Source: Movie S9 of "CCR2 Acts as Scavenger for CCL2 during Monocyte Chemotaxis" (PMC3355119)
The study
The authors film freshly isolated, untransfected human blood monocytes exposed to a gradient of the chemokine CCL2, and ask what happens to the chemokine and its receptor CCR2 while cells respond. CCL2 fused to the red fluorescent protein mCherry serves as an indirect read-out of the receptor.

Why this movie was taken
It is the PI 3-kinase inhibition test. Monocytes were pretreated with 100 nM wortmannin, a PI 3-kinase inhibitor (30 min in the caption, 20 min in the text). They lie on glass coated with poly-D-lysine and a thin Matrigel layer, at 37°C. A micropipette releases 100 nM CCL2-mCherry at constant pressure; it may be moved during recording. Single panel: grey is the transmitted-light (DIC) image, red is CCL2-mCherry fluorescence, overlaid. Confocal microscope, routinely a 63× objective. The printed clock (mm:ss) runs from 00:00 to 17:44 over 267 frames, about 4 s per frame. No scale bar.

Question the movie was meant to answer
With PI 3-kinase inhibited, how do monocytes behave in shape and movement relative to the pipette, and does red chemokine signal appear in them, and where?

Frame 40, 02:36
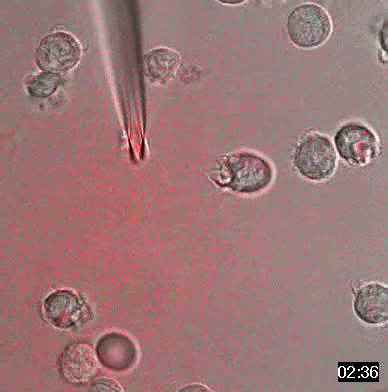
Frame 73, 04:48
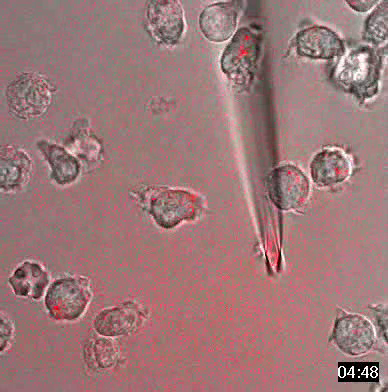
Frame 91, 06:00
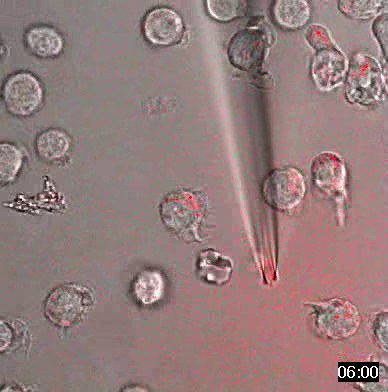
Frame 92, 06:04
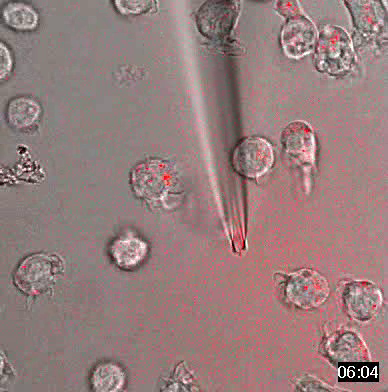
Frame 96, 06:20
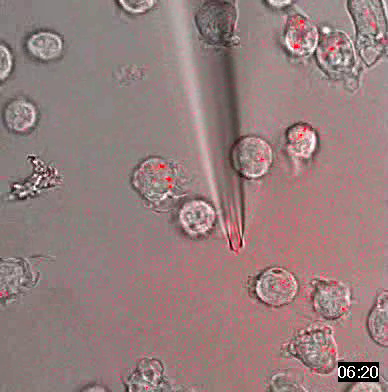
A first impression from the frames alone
Repeated steering and crawling toward CCL2 after wortmannin treatment. Seen: attached cells build ruffled fronts toward the tip, advance relative to fixed debris, and re-aim after source moves near 04:48, 08:32 and 13:28, then follow the withdrawing tip. Known: PIP3 is a standard amplifier of leukocyte polarity, but some leukocytes migrate without it. Inference: a PI 3-kinase-independent route from CCR2 to actin is enough for repeated re-orientation, not just a first polarisation. The degree of inhibition is not shown.

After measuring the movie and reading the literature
Some wortmannin-treated monocytes still re-aim at chemokine
In this one movie, monocytes treated with the PI 3-kinase blocker wortmannin still crawled toward a chemokine pipette in 13 of 28 tracked stretches, and 3 of 4 turned round after the pipette moved behind them, as the source paper already says.

What this movie cannot show comes first. No PIP3 reporter was filmed, so whether wortmannin had switched PI 3-kinase off is untested here, and so is the route from the receptor to actin. A blind comparison with untreated cells failed, because the control movies gave only 2 scorable untreated and 3 toxin-treated cells.

Chemokines tell a white blood cell where to put its front, and PI 3-kinase was long thought to amplify that choice. Movie S9 gives monocytes wortmannin and then moves a pipette leaking CCL2. The stage moves too, so every track was corrected for seven jumps of about 31 pixels.

Some cells still steer. Of 28 tracked stretches, 13 approach the tip by at least a fifth of a cell, 12 stay put and 3 leave. Those that move point toward the current tip more than chance would give (mean cosine 0.37, p=0.005; 0.36, p=0.03 when counted per cell). Fronts scored on rotated crops with the tip hidden agree (15 of 28 scorable, mean cosine 0.41, p=0.010). Where the source swung by more than 90 degrees, 3 of 4 tracks followed and 1 stayed. One cell crawled 45 pixels to the first tip and 52 pixels back to the second. After the next move it built a front at its old rear within about 1.5 minutes, but then moved only 4 pixels toward the tip.

The field does not follow the last withdrawal: the mean cosine there is 0.02, and only a few near cells do so.

Controls fit. In untreated S1, 4 of 5 cells approach; in untreated S7, 2 of 2, and 4 of 6 after a move, with 1 going away. With pertussis toxin, 0 of 5 travel, so outflow alone does not produce the approach and Gi signalling is needed.

The interpretation is reasonable for cells near the source but borrowed from elsewhere. The authors say full inhibition was confirmed, 'not shown'. Their 2010 paper (PMC2855346) shows a PIP3 probe staying diffuse in the same dose while THP-1 cells, driven through another receptor, reverse.

Nothing here is new. The source paper says of this movie that treated monocytes 'can rapidly flip their polarization axis following displacement of the pipette'. Two cautions remain: Figure 8B-C aligns each track to its own direction, so it does not test aim, and the stills in Figure 8A do not match Movie S9, although Figures 6 and 7 match theirs.

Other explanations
1. Residual, recovering or locally spared PI 3-kinase does the steering. FOR: no reporter here; exposure given as 20 min (text) or 30 min (Methods and caption), the compound as wortmannin or 17-hydroxy-wortmannin. AGAINST: diffuse PIP3 probe at the same dose in 2010, other receptor; Methods say assayed in the presence of the compound. About 18%.
2. Flow, stage shifts or drift look like crawling. FOR: loose cells are swept about; stage jumps; independent debris check failed. AGAINST: jumps corrected; outflow would push cells away; ruffles form on the tip side; 0 of 5 pertussis-toxin cells travel. About 3% for near cells, more for the scatter in epoch 4.
3. Chance or selection of a few good cells. FOR: 15 of 28 stretches do not approach by 8 px; re-aiming rests on 3 of 4 tracks; epoch 4 is at chance; tracks were kept after inspection of an overlay. AGAINST: per-cell p=0.03; masked fronts p=0.010. About 4%.

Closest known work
PMC2855346 (opened), same laboratory, PLoS ONE 2010, 'Polarization of Migrating Monocytic Cells Is Independent of PI 3-Kinase Activity'. SAME: 100 nM wortmannin, moved pipette, axis reversal, conclusion that PI 3-kinase is not required; untreated blood monocytes reversing several times toward CCL2, in under a minute; the PIP3 reporter check the first reader asks for (PKB-PH probe diffuse). DIFFERS: wortmannin reversal there is in THP-1 cells with alpha2A-adrenoceptor and agonist UK 14'304; Movie S9 is blood monocytes with their own CCR2.
PMC3355119 (source, opened): states the finding itself, so nothing in the reader's claim is left as new; only my counts (which cells, how often, how well aimed) are additional.
PMC9627044 (not opened; abstract): DOCK2 and PI3K delta as complementary routes in CXCR5-driven B cell migration; other cell and receptor.
PMC6210562 (not opened; abstract): M1 macrophage (J774 line) chemotaxis to damaged muscle cells described as PI3K-dependent; other cell and stimulus.

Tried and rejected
Automatic segmentation merged clusters and served only to pick cells for masked scoring. Tracks that swapped cells (1_1, 4_3, 4_14 and others) were dropped by eye from the overlay in a check. Debris template matching failed (score 0.09-0.22 after the reference frame). Blind comparison with other movies failed for lack of scorable cells. Follow-the-withdrawing-tip as a field-wide claim was rejected (epoch 4 cosine 0.02). Treating Fig 8A as stills of Movie S9 was rejected, while Figs 6 and 7 do match their movies.

